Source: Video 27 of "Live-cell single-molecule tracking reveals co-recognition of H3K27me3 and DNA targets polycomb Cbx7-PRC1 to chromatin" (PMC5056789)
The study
The authors track single HaloTag-labelled Cbx proteins, which are subunits of the Polycomb complex PRC1, in living mouse embryonic stem cells, and test what governs their association with chromatin. They compare full-length Cbx7 with mutated or truncated versions.

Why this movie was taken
It belongs to the residence-time series. Wild-type (PGK12.1) mouse embryonic stem cells stably express, at basal level, HaloTag fused to only the chromodomain of Cbx7 (amino acids 8-62). A small share of molecules is labelled with the dye JF549 (shown in green), so that spots can be followed as individual molecules. Inclined (HILO) illumination, single panel; no separate DNA or nuclear marker is described. Each frame is a 30 ms exposure followed by 170 ms dark, so 0.2 s per frame; low laser power and dark intervals limit photobleaching. 250 frames, clock 0.0 to 49.8 s. Scale bar 2 µm. In the analysis, slow-moving spots (diffusion below 0.10 µm²/s) count as chromatin-bound and their duration is measured.

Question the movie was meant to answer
How long do individual chromodomain molecules stay in one place before they disappear or move?

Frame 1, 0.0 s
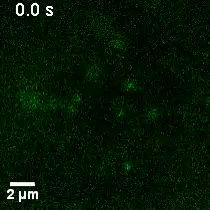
Cbx7 normally brings the Polycomb complex PRC1 to silenced genes in embryonic stem cells. Its chromodomain holds trimethylated lysine 27 of histone H3, a mark written by PRC2, in a small aromatic cage. Other parts of the protein contact DNA and, through the C-terminal Cbox, join it to PRC1. Here the cell carries only the chromodomain fused to HaloTag, so any stable attachment must come from that reader module without those partners. In vitro its grip on the methylated histone tail is weak, so short stays would be expected; the movie tests this by timing how long single JF549-labelled molecules remain in place.

At the start, a handful of labelled molecules are slow enough to form compact spots, notably one near the centre of the field, two fainter ones below it and an isolated one further down. A freely diffusing fusion of this size would probably travel around half a micrometre or more in 30 ms and smear out, so these are candidates for chromatin-bound molecules. The broader, weaker patches, including the haze at the left, could be moving or out-of-focus molecules, or background. Without a nuclear marker I cannot confirm that every spot is nuclear, and one frame cannot give a residence time.

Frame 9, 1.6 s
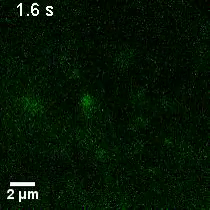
The isolated chromodomain mostly samples chromatin briefly, but one molecule now holds long enough to be a credible bound visit. No compact spot from the start is still in place at 1.6 s. The bright central molecule loses its position within 0.2 s, with only a broader signal about 1 µm away, so it was probably passing slowly rather than bound. The isolated lower molecule stays near its site to 0.4 s, and a faint one beneath the centre can be found at nearly the same position until about 0.6 s.

A newcomer low in the field then stays within about 0.15 µm in every exposure from 0.6 to 1.2 s. By 1.4 s it has shifted about 0.4 µm and blurred, and it is lost by 1.6 s. So small a wander over 0.6 s fits attachment to slowly moving chromatin, probably through H3K27me3. A second newcomer, right of centre, moves about 0.3 µm between 0.8 and 1.0 s and then leaves.

Such stays fit a weak reader, though bleaching or leaving the focal plane could end any single track. Continuing arrivals favour exchange with a mobile pool. The bright molecule now left of centre trails a smear, suggesting movement during the exposure or overlapping molecules.

The left-hand haze stays put and is too broad for one focused molecule, so out-of-focus signal or background fits it better.

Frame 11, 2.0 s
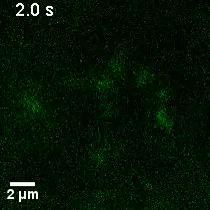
The chromodomain pool looks mostly mobile here, with one molecule pausing briefly at most. The bright molecule left of centre is still detectable at 1.8 s as a smaller, weaker spot about 0.4 µm away, and by 2.0 s no focused spot remains there. A chromatin-bound molecule at the 0.10 µm²/s cutoff would typically move about 0.3 µm in 0.2 s, so this may be one slow step, a late capture after the smear at 1.6 s, or a different molecule. Release, bleaching or loss of focus could each have ended it.

At 2.0 s several blurred molecules occupy the area above and to the right of centre, none with a matching compact spot at 1.8 s. The brightest is stretched over more than 1 µm, as expected if it diffused at several µm²/s during the 30 ms exposure, although two neighbours could look the same. Such molecules are probably sampling chromatin without a lasting hold on H3K27me3. The left-hand haze persists.

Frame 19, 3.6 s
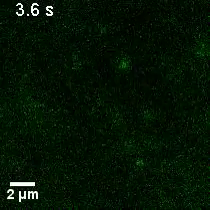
The chromodomain pool stays mobile, and I see no molecule held at one site over this interval. The stretched molecule on the right at 2.0 s has left its position by 2.2 s. Another, elongated over more than 1 µm at 2.6 s, is gone by 2.8 s. Compact spots near the centre at 2.8 and 3.0 s lie about 1.5 µm apart, too far for one chromatin-bound molecule, so these are separate visits or one fast mover. This suggests the chromodomain alone repeatedly samples chromatin with little lasting grip on H3K27me3.

By 3.6 s two molecules form compact spots, a brighter one above centre and a smaller one lower down, making them new candidates for binding. The lower one lies about 0.6 µm from a broad patch at 3.4 s, so a mobile molecule may have just been captured, but the link is unproven.

The left-hand haze lasts to 3.4 s, then weakens, which argues against constant background and leaves out-of-focus molecules more likely, unless this is flicker.

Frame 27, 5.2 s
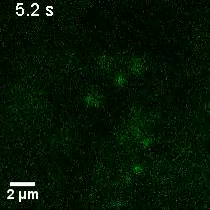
Some chromodomain molecules again pause long enough to be credible chromatin-bound visits. The lower molecule from 3.6 s stays within about 0.1 µm at 3.8 and 4.0 s and is lost by 4.2 s, a hold of at least 0.4 s, whereas the brighter one above centre has already gone by 3.8 s. Mobile molecules dominate next: one smears over about 2 µm at 4.2 s, and no compact spot is evident at 4.4 s.

At 5.0 s the reader catches again. A bright molecule above centre stays within about 0.1 µm to 5.2 s, and a lower one probably stays within about 0.25 µm, while a brighter neighbour less than 1 µm from it disappears. The lower pair lies near the 3.6 s site but not on it, so local enrichment of H3K27me3 is possible, though chance could explain it.

These short stays fit weak histone binding, but bleaching or defocus could also end them. The left-hand haze flickers from exposure to exposure but is clearly fading: by 5.2 s it is at roughly a third of its starting brightness. A patch that dims steadily in one place fits out-of-focus dye that is bleaching or drifting further from focus, not the exchanging nuclear pool.

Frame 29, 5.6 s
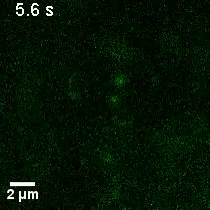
One chromodomain molecule is now making the clearest chromatin-bound visit so far. The molecule above centre, first caught at 5.0 s, keeps its place within about 0.1 µm through 5.4 and 5.6 s, so its stay is at least 0.6 s and still running. That is far too little movement for a free fusion protein and fits attachment to slowly moving chromatin, probably through H3K27me3, although the movie does not show the mark. Brief release and recapture between exposures would look the same.

Its neighbours turn over around it. Both compact lower molecules have lost their positions by 5.4 s, and weaker signals about 1 µm or more away cannot be confidently linked to them. A molecule smeared over more than 1 µm near the centre at 5.4 s has gone by 5.6 s, as expected of the mobile pool. A compact newcomer about 1.5 µm below the held molecule at 5.6 s is only a candidate for binding.

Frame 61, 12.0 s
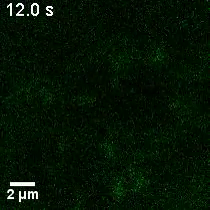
The chromodomain can hold for seconds, but this is the exception. The molecule above centre, caught at 5.0 s, is still within about 0.1 µm of its site in every exposure to 7.6 s, so its visit lasts at least 2.6 s. Its brightness stays steady to the end, and at 7.8 s it is gone in a single step. Release from H3K27me3, bleaching or defocus could have ended the stay, and release and rebinding within the 0.17 s dark gaps could have prolonged it.

Around it the pool keeps turning over. Its lower neighbour from 5.6 s has lost its site by 5.8 s. A compact molecule low in the field stays within about 0.15 µm at 9.6 and 9.8 s and has left by 10.0 s, an example of the much commoner short visit. After 7.8 s no other molecule stays confined for even 1 s, while smears more than 1 µm long appear repeatedly, as expected of a mobile pool.

Broad signals recur at upper right between 11.0 and 12.4 s, two of them within about 0.1 µm, but they are too diffuse to call bound. At 12.0 s no convincing compact spot remains, consistent with a largely mobile pool and a weak reader.

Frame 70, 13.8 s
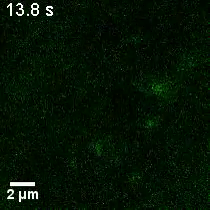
The chromodomain pool keeps sampling the nucleus without any clear chromatin-bound visit. The best candidate, right of centre, is compact at 12.6 s and about 0.35 µm away at 12.8 s. That single step is compatible with either a loosely held or a slowly diffusing molecule. By 13.2 s its site is empty, and a signal stretched over roughly 2 µm lies about 1 µm away, either one molecule moving during the exposure or two neighbours.

Sharpness alone does not prove binding: two molecules are compact at 13.6 s, yet the nearest spots at 13.8 s lie about 1 µm and 0.6 µm away. If these are the same molecules, they moved faster than the bound cutoff, so they may have been caught in momentary pauses.

At 13.8 s a bright newcomer on the right has a focused core within a wide blur, perhaps moving and pausing within one exposure. Its appearance within about 1 µm of the 12.6–13.2 s signals hints at a favoured region, but chance is equally plausible.

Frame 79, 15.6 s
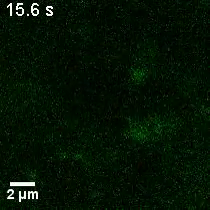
The chromodomain pool mostly samples without settling, with one short hold. The bright newcomer on the right at 13.8 s has left its position by 14.0 s, as has the compact one below it, so neither made a lasting chromatin-bound visit. A compact molecule low in the field at 14.0 s has no counterpart at 14.4 s.

Above centre, a small sharp molecule then appears at 14.4 s and is within about 0.15 µm at 14.6 s. A weaker, broader signal lies at the same place at 14.8 s, and the site is empty by 15.0 s. This fits a bound visit of at least 0.2 s, perhaps 0.4 s, ended by release, defocus or bleaching. Another sharp spot, right of centre at 14.8 s, is gone by 15.0 s, when the nearest compact spots lie over 1 µm away.

The diffuse signals now spread over about 3 µm at 15.2 s and 4 µm at 15.6 s. One fusion protein diffusing at several µm²/s would seldom cover that in 30 ms, so these probably combine several mobile or out-of-focus molecules.

The rounded signal right of centre at 15.6 s nearly overlaps a faint patch from 14.0 s. That site looks empty in between, so a separate arrival is likelier than one long stay, and shared H3K27me3 there is only a guess.

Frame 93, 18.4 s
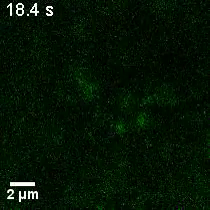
The chromodomain continues its brief visits, and no molecule keeps its site for longer than two exposures. The rounded molecule right of centre moves about 0.3 µm by 15.8 s and a further 0.5 µm by 16.0 s. The nearest compact molecule lies over 1 µm away at 16.2 s, so if this is one molecule it was slowed for about 0.4 s and then moved on. Few focused molecules remain from 16.6 to 17.0 s, yet sharp ones return from 17.2 s. The lull therefore probably reflects chance or molecules moving out of focus, rather than bleaching of the whole labelled pool.

A sharp molecule low and right of centre at 17.2 s stays within about 0.25 µm at 17.4 s and has shifted by 0.8 µm at 17.6 s, so any capture there was short. The sharp molecules near the centre at 17.4 and 18.0 s lie about 1.4 µm apart. Compact spots at 17.6 and 17.8 s lie between half and one and a quarter micrometres from each of these, as a slowly diffusing molecule would, though separate visitors could look the same.

Two compact newcomers are present lower down at 18.4 s, near signals smeared over about 2 µm, so possible captures and mobile molecules coexist. Nothing here approaches the hold of at least 2.6 s seen earlier.

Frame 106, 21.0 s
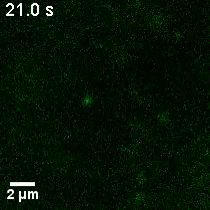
The isolated chromodomain stays mostly in its sampling mode, but left of centre it begins to alternate short pauses with larger steps. The two compact molecules from 18.4 s have left their sites by 18.8 s. The sharpest spot then lies about 1.3 µm from the nearer one, too far for a bound molecule, and is itself gone by 19.2 s, when only broad signals from mobile or defocused molecules remain.

From 19.8 to 21.0 s a compact molecule is present left of centre in every exposure, always within about 1.3 µm of the middle of the area it covers. It keeps its place to within 0.1 µm between 20.4 and 20.6 s. The other steps run from about 0.4 to 1.4 µm, more than the bound cutoff typically allows but less than steady free diffusion would give. One molecule alternating between brief capture and release fits this, and so do successive visitors.

At 20.6 s a molecule appears within about 0.3 µm of an 18.4 s site that looked empty in between. This suggests a separate arrival; shared H3K27me3 there is possible, but chance is not excluded. The sharp molecule left of centre at 21.0 s is a new binding candidate.

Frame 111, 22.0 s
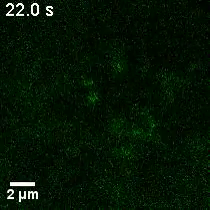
One chromodomain molecule now makes the most credible chromatin-bound visit since the one at 5.0–7.6 s. The sharp molecule left of centre at 21.0 s shifts by about 0.4 µm at 21.2 s, then signal stays nearby, broad at 21.4 s and refocused at 21.6 s. From 21.6 to 22.0 s it stays within about 0.15 µm, far less than a free fusion would travel. This supports a hold of at least 0.4 s, perhaps 0.8 s or more. The early jump and blur could be loose capture, release and rebinding, or another molecule crossing the site, so I would not confidently count the full second as one stay.

Elsewhere, the reader makes shorter pauses. Two molecules right of centre each stay nearby for two successive exposures, one within 0.1 µm and the other within about 0.4 µm. A faint one low in the field stays within about 0.2 µm between 21.6 and 21.8 s. All are then lost. By 22.0 s, diffuse signals spread over about 2 µm there suggest several mobile or defocused molecules.

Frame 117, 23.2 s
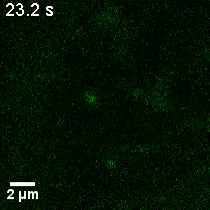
The chromodomain molecule left of centre is still held, approaching the longest visit seen so far. It appears at its site in every exposure from 22.0 to 23.2 s, wandering no more than about 0.2 µm. Counted from 21.6 s, the stay is at least 1.6 s and still running, against 2.6 s for the earlier hold above centre. It broadens briefly at 22.6 s, perhaps from local movement or a slight focus change, then sharpens again. This fits attachment to slowly moving chromatin, probably at H3K27me3, where closely spaced marked nucleosomes could recapture a weak reader after unseen releases.

Its neighbours show the more usual behaviour. A fainter molecule beside it at 22.0 and 22.2 s shifts by over 1 µm, if it is the same one, and is gone by 22.4 s. Compact spots right of centre at 22.2 and 22.4 s lie about 1.5 µm apart, and a sharp one at 23.0 s has left by 23.2 s. Because the held molecule's dye survives many exposures, bleaching alone is less likely to explain all these brief visits. The compact molecule low in the field at 23.2 s is only a new candidate.

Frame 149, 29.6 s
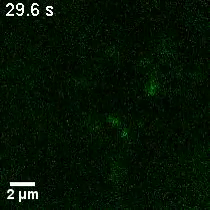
The isolated chromodomain now gives by far its longest chromatin-bound visit. The molecule left of centre is present at its site in every exposure to 27.2 s, never more than about 0.15 µm from its mean position. The hold from 21.6 s therefore lasts at least 5.6 s. From 23.8 s it is also sharper and brighter than before, as a molecule well in focus and barely moving would be. A weak reader could last this long if neighbouring H3K27me3 nucleosomes keep recapturing it in the dark gaps, but that is a guess.

At 27.4 s an equally bright, sharp molecule lies about 0.6 µm from that site, which is now empty. Weaker signals stay within about 0.4 µm of the new place at 27.6 and 27.8 s and are gone by 28.0 s. One step after such steady anchoring suggests release and brief recapture nearby, or a shift of the chromatin itself, though another molecule arriving just then is not excluded. Bleaching or defocus could account for the fading.

The low candidate from 23.2 s is gone by 23.4 s, and other molecules remain transient or blurred. After an almost empty view at 28.6 s, fresh molecules arrive: one right of centre at 29.0 s, and at 29.6 s two near the centre about 1.3 µm apart and an elongated one to the right. Labelled molecules therefore remain available.

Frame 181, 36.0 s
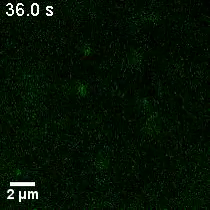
The isolated chromodomain returns to sampling, and nothing here repeats the long hold of 21.6–27.2 s, but one molecule lingers right of centre. All three arrivals from 29.6 s have left their sites by 30.6 s. From 30.4 to 31.8 s a bright compact molecule is then present in every exposure within an area about 2 µm across. Its steps are first 0.6–0.9 µm, more than the bound cutoff allows. From 31.4 to 31.8 s they shrink to about 0.3 µm and it is lost or over 1 µm away by 32.0 s. If this is one molecule, it was slowed and then held for about 0.4 s, as expected if it repeatedly engages and releases chromatin; successive visitors are less likely but not excluded.

Left of centre, another sharp molecule stays within about 0.3 µm at 32.0 and 32.2 s. The compact molecules at 35.0 and 36.0 s lie about 0.5 µm apart, but at 35.4 s the bright molecule there is about 1 µm away and at 35.6 s none is in focus, so separate visits are likelier than one stay.

Diffuse signal over about 3 µm low in the field at 35.0 s is gone by 36.0 s, suggesting several mobile or defocused molecules. Continuing arrivals show that bleaching has not exhausted the labelled pool.

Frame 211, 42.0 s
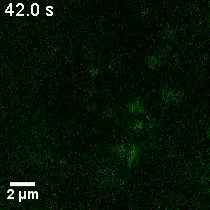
The chromodomain pool keeps sampling, and in the central area where nearly all visits fall, no molecule holds its site for more than about 0.4 s. The candidate left of centre at 36.0 s moves on at once. A sharp molecule about 1.3 µm away at 37.0 s lingers to 37.4 s in steps of about 0.5 µm, slower than free diffusion but looser than the bound cutoff usually allows. Another right of centre stays within about 0.35 µm per step from 39.4 to 39.8 s.

Few molecules are in focus around 40.0 s, but several return by 42.0 s, so the lull reflects chance or defocus better than a bleached pool. One at 42.0 s lies within about 0.2 µm of a 38.0 s site that looked empty in between, so a new visitor is likelier than a 4 s hold. Nearby, signal stretched over more than 1.5 µm suggests a mobile molecule or overlapping neighbours.

A different behaviour appears at the far lower left, outside that area. A faint spot stays within about 0.3 µm in nearly every exposure from 35.8 to 37.4 s. Similar spots then follow one another inward over about 2 µm by 41.0 s, mostly in small steps. Slow, outlying signals like these may be cytoplasmic particles, dye at another cell or molecules near the nuclear edge. They move slowly enough to count as bound, yet need not be on chromatin.

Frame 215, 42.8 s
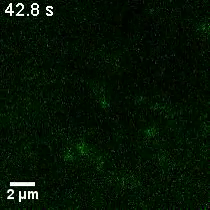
The isolated chromodomain is sampling rapidly, while one slow molecule at the edge of the active area comes to the end of its stay. All the brighter molecules of 42.0 s, including the one near the 38.0 s site and the stretched signal below it, have left their positions by 42.2 s. That weakens any case for a lasting hold at the earlier site.

The exception is a faint molecule low and far left of centre. It is within about 0.1 µm of the same place at 42.2 and 42.4 s, and it had been within about 0.3 µm in every exposure since 41.2 s, a stay of at least 1.2 s. It is gone at 42.6 s, and a spot about 0.5 µm away at 42.8 s may or may not be the same one. It could be bound to chromatin near the nuclear border, but without a nuclear marker a slow particle outside the nucleus fits as well.

The bright molecule right of centre at 42.4 s has only a broad signal over 1 µm away at 42.6 s, as expected of mobile molecules, though they may be unrelated. At 42.6 s little is in focus, yet compact molecules return at 42.8 s. One near the centre trails a faint tail of about 1 µm, perhaps moving and then pausing within the exposure.

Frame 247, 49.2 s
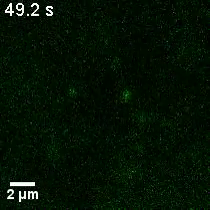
The isolated chromodomain is still mostly visiting, but some molecules now linger in loose, borderline fashion. The compact candidates of 42.8 s have left their sites by 43.8 s, when the brightest molecule, with a curved smear over about 1 µm beside it, has probably been moving, or overlaps a neighbour.

Right of centre, a sharp molecule at 45.2 s stays within about 0.3 µm at 45.4 s and is gone by 45.6 s. A very bright one then appears there in each exposure from 46.2 to 46.8 s, moving about 0.4–0.5 µm per step. From 48.0 to 49.2 s a compact molecule is again present in every exposure, wandering over roughly 1.5 µm in steps of about 0.25–0.9 µm, the shortest between 48.4 and 48.6 s and between 48.8 and 49.0 s. These steps straddle the bound cutoff. A reader that repeatedly releases H3K27me3 and is recaptured nearby would move like this, but so would a slowly diffusing molecule, and successive visitors are possible.

At the far lower left, a faint spot keeps to within about 0.4 µm in nearly every exposure from 44.8 to 47.2 s, over 2 s. It lies outside the area where most visits fall, so it may not be on chromatin at all. The brightness of these late molecules shows that labelled reader remains.

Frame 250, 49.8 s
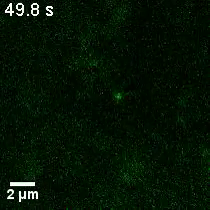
The isolated chromodomain ends the recording with a loose, borderline visit rather than a firm hold. The brighter molecule near the centre at 49.2 s remains in the same neighbourhood at 49.4 and 49.6 s, but moves about 0.35–0.4 µm per step and almost returns to its start. That is slightly more than a molecule at the bound cutoff typically moves, and far less than free diffusion. It may be attached to locally mobile chromatin, or releasing H3K27me3 and being recaptured close by.

Its signal weakens and spreads at 49.6 s, and at 49.8 s a sharp molecule lies about 0.8 µm away. This could be release and recapture or a different molecule, and the movie stops before either can be tested.

Its fainter partner from 49.2 s is gone by 49.4 s, as is a newcomer to the right by 49.6 s. Broad patches 1–2 µm across then suggest mobile or defocused molecules, so the reader still mostly samples chromatin.

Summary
Cbx7 normally helps bring PRC1 to silenced genes. Its chromodomain reads H3K27me3, the mark written by PRC2, while other parts contact DNA and join PRC1. This cell's tagged protein has only the reader; the CBX chromodomains bind methylated histone peptides weakly in vitro (PMC6411926).

Over 49.8 s the isolated chromodomain mostly sampled the nucleus. Molecules appeared in focus, paused for one or a few exposures, then vanished or gave way to smeared signals 1–2 µm long, as mobile molecules would (1.6–4.4 s, 13.6–14.0 s, 42.0–42.8 s). Two molecules held far longer, and were seen at their sites in every exposure. One above centre stayed within about 0.1 µm from 5.0 to 7.6 s. Another, left of centre, stayed within about 0.15 µm from 21.6 to 27.2 s, then stepped 0.6 µm and faded. Shorter holds came at 0.6–1.2 s and 3.6–4.0 s. Others lingered more loosely, in steps near or above the bound cutoff (30.4–31.8 s, 48.0–49.6 s). The number of compact spots hardly fell, so a mobile labelled pool remained throughout.

Two signals fell outside the area of most visits: a haze at the left that faded within about 7 s, and faint, slow spots at the lower left after 35 s. Neither need be chromatin-bound protein.

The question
The movie answers this partly. Most compact molecules kept their place for a single exposure; about one in ten linked to a next one, and stays of 0.4–0.6 s were few (0.6–1.2, 3.6–4.0 s). About a quarter of the two-exposure links would arise by chance, judged by shuffling the frames. The exceptions lasted 2.6 s (5.0–7.6 s) and at least 5.6 s (21.6–27.2 s).

Bleaching, defocus and release look alike at the end of a track, so these few tracks give a range, not a mean residence time. In single movies from the same series measured the same way, stays of at least 1 s held about 6% of compact spots here, against about 60% for full-length Cbx7, half for Cbx7 without the chromodomain and a quarter for the F11A mutant. One cell of each is not a test, but it suggests that the missing parts supply much of the long attachment.

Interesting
1. Stays were very uneven, with sub-second visits beside holds of seconds. Dense H3K27me3 may recapture a weak reader, as proposed for CBX8 (PMC6411926), or a second binding mode may exist: the Cbx7 chromodomain also binds RNA (PMC8517511) and that of CBX8 binds DNA (PMC6411926). Confidence is high that stays differ, low on cause. Test with bleaching-corrected dwell times in normal and Eed-deficient cells, and with aromatic-cage mutants of the isolated domain.

2. Some molecules lingered in intermediate steps of about 0.25–0.9 µm per 0.2 s (19.8–21.0, 30.4–31.8, 48.0–49.6 s). They may hop between nearby nucleosomes or ride mobile chromatin. Confidence is low to moderate, because separate visitors could mimic this. Test with faster imaging at sparser labelling, tracking a chromatin locus in parallel.

3. Molecules appeared within 0.2–0.3 µm of sites that had looked empty (18.4 and 20.6 s; 38.0 and 42.0 s). Across the movie, returns to a spot after a second or more were hardly commoner than to its surroundings, so chance explains these well. Test for H3K27me3-rich sites with a second-colour full-length Cbx7 or H3K27me3 marker.

